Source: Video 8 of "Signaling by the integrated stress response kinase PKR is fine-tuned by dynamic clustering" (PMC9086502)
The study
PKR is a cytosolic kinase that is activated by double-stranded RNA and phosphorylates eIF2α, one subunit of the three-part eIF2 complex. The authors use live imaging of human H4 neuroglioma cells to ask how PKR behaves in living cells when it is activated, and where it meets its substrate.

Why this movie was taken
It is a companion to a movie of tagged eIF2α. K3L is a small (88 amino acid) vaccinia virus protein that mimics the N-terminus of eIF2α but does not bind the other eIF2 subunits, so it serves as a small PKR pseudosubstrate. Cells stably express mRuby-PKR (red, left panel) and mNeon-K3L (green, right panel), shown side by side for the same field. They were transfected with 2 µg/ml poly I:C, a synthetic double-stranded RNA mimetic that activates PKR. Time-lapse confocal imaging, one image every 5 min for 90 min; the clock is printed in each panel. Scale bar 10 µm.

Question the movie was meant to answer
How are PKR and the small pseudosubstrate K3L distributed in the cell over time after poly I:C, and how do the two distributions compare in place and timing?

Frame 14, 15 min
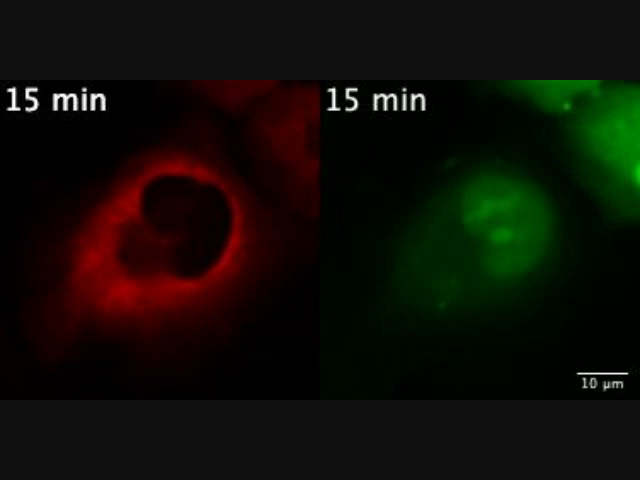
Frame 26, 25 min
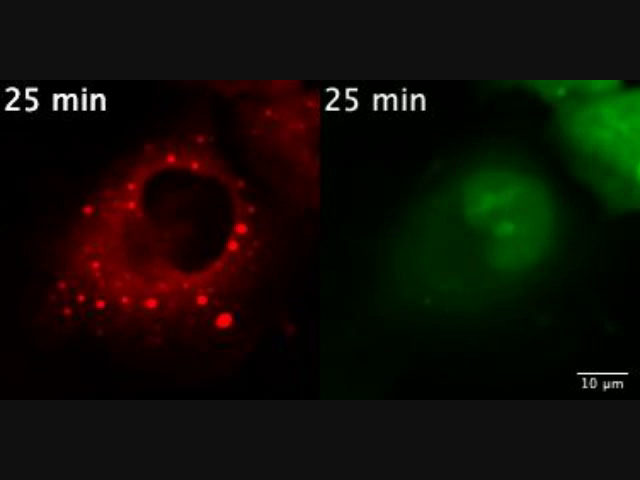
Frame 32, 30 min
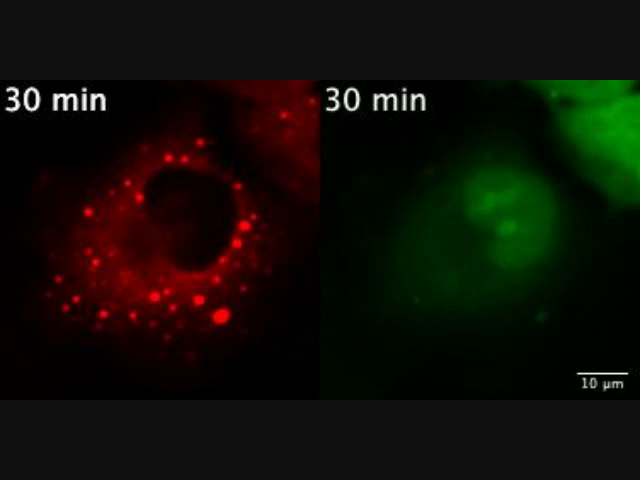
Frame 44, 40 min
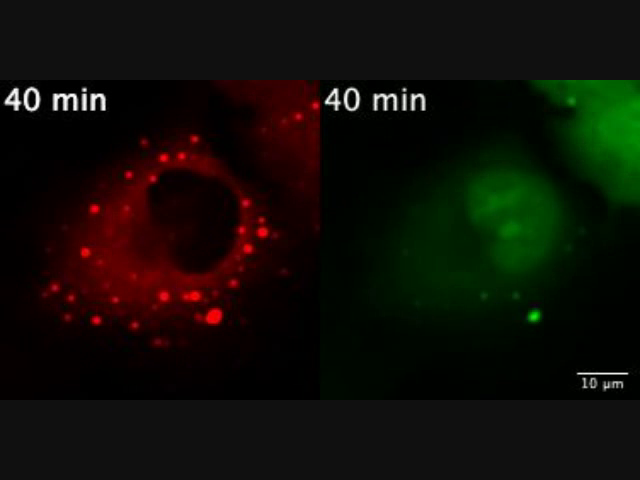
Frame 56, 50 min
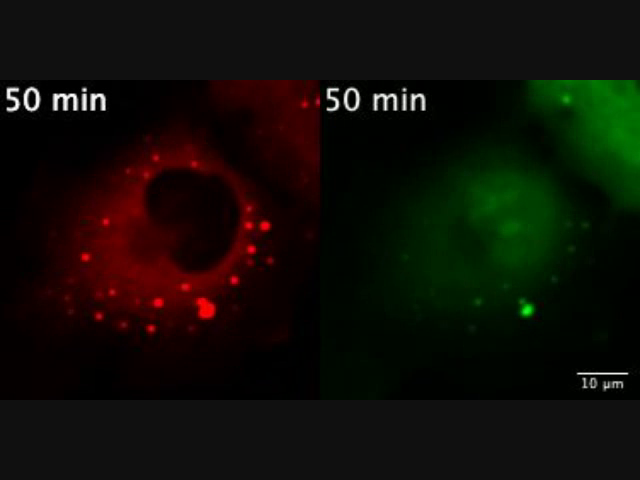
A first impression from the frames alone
K3L loads onto PKR clusters minutes after they form, as if the clusters must mature before the docking surface is available. Seen: PKR foci, including the largest at nearly full size, appear between 20 and 25 min with no clear K3L. A faint K3L spot is present at the largest at 30 min, is bright at 35 to 40 min, and reaches most bright foci by about 50 min. The PKR area of the largest barely grows meanwhile. Known: K3L mimics the part of eIF2α that docks on the PKR kinase domain, and PKR autophosphorylates after dimerizing. Inference: assembly and substrate docking may be separate steps, so K3L could report when kinase domains inside a cluster become active or accessible. Alternatives are slow accumulation to a detection threshold, rising PKR density hidden by display saturation, and slow entry into a dense body. A small protein diffusing freely in cytosol should reach a cluster within seconds, so diffusion outside the cluster is an unlikely cause.

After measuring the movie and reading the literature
Viral decoy joins PKR clusters minutes late
In the one cell filmed, clusters of the virus sensor PKR form with almost none of a small viral decoy of its target and fill with it over the next 5 to 20 minutes; the paper already reports this lag as about 10 minutes, and its cause is untested.

The mechanism cannot be tested here: there is one cell, no kinase-dead or non-docking control, and no timed phospho-PKR. What can be tested is the timing.

PKR is a kinase that senses double-stranded RNA. After poly I:C, it gathers into clusters between 20 and 25 min. K3L is a small viral decoy of PKR's target eIF2α. At 25 min 0 of 27 tracked clusters carry clear K3L. The largest is at 4% of its K3L plateau, then 10% at 30 and about 50% at 35 min, while its displayed PKR hardly changes. Its core is clipped, but at the unclipped rim PKR rises 24% from 25 to 40 min and K3L 12-fold. Smaller clusters of matched PKR brightness reach half at 41.6 min (95% 38.6-45.0), against 34.4 min for the largest; those with clear K3L go from 0 of 8 at 25 min to 10 of 11 at 45 min. Figure 4D agrees and eIF2α shows no such loading in Video 7. The lag is therefore real in this cell.

Some results limit it. Of 15 clusters followed from 25 min, 8 vanished before showing K3L, so late averages favour survivors. Area of the largest grew 71% by 50 min. One of 6 newborn clusters, first seen at 50 min, already carried K3L, which speaks against a fixed maturation time for each cluster.

The reading I favour, at about 50%, is that assembly precedes availability of docking-competent PKR. PKR T446A still clusters, and bulk phospho-PKR appears after clusters begin. But that blot signal is later than the K3L loading, and the authors' model draws PKR phosphorylated before it clusters. Slow exchange in a dense body, limited K3L or a cell-wide change, and hidden PKR growth remain; the rim test makes the last unlikely. That phosphorylation sets the delay is inference.

The finding is in the source paper. Its Results, Fig. 4D legend and Video 8 legend state a lag of about 10 min, and the Discussion takes it to mean that clustering is not necessarily coupled to eIF2α phosphorylation. Corbet et al. report variable phospho-PKR between foci, without K3L. What is left is a lag curve from one cell and a 7-min lead of one large cluster, too few to establish a size rule. I score it low. The deciding test is unsaturated imaging every 10-20 s with kinase-dead PKR and non-docking K3L.

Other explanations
(1) Slow entry into or slow exchange within a dense body (about 20%). For: about half of clustered PKR is immobile by FRAP; the process takes minutes. Against: the mobile half exchanges with t1/2 about 4 s; the largest focus reaches half first (34 v 42 min), opposite to a depth limit. (2) Limited K3L supply from nucleus or cytosol, or a cell-wide rise in docking-competent PKR or K3L affinity independent of the cluster (about 15%). For: the late newborn focus with K3L (1 of 6); nuclear K3L falls 77 to 63.5 from 40 to 55 min. Against supply: K3L in cytosol was about 30 and steady before loading, the nuclear fall follows the start of loading, and neighbour fading and focus confound it. (3) PKR density rising behind clipping (about 10%). For: core clipped; V1 top foci brighten 5.6k to 8.3k in about 8 min. Against: rim +24% PKR against 12-fold K3L, assuming a near-linear display; a density rise in matched foci is not seen. (4) Threshold, bleed-through, focus, compression (about 5%): green should have appeared with PKR if bleed-through; figure stills agree. Display gamma may still distort the curve shape.

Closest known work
PMC9086502 (source; opened in passages): nearest known, same cell and same lag, stated three times; differs only in lacking per-focus kinetics and in reading the lag as uncoupling of clusters from eIF2α phosphorylation. PMC9388085 (Corbet et al. 2022; opened, passages): PKR foci in A549 cells, phospho-PKR content varies between foci, kinase-dead PKR more enriched, foci mostly precede translational repression; no K3L found. PMC11556786 (PKR variants and K3L; abstract only) and PMC11234502 (review; abstract only): context. Left as new: the kinetics of one cell (half-rise 34 min for one large focus, 42 min for the rest, rim test).

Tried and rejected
Linking across 5-min gaps breaks tracks (116 in all), so individual lags exist for only 6 distinct foci: 5 min (largest), 5 (marginal), 10, 15, 15 and 20. 'Since 25 min' v 'newly tracked' foci: similar ratios, but many 'new' foci are tracking breaks. Nuclear K3L decline as a supply sign: confounded. V1 growth curve: clipped, and printed text is detected early. Survivorship: detected foci fall from 27 to 8 and K3L-poor ones are lost (8 of 15), which can inflate late averages; loading at 35-45 min in tracked foci is still seen. Neighbour cell: one spot was green with weak PKR (405 v 913 at 30 min) and may be a pre-existing green spot; the others lie on the analysis border. My earlier wording that the rise was shown to be sigmoidal, and 20% for hidden PKR density, were revised.

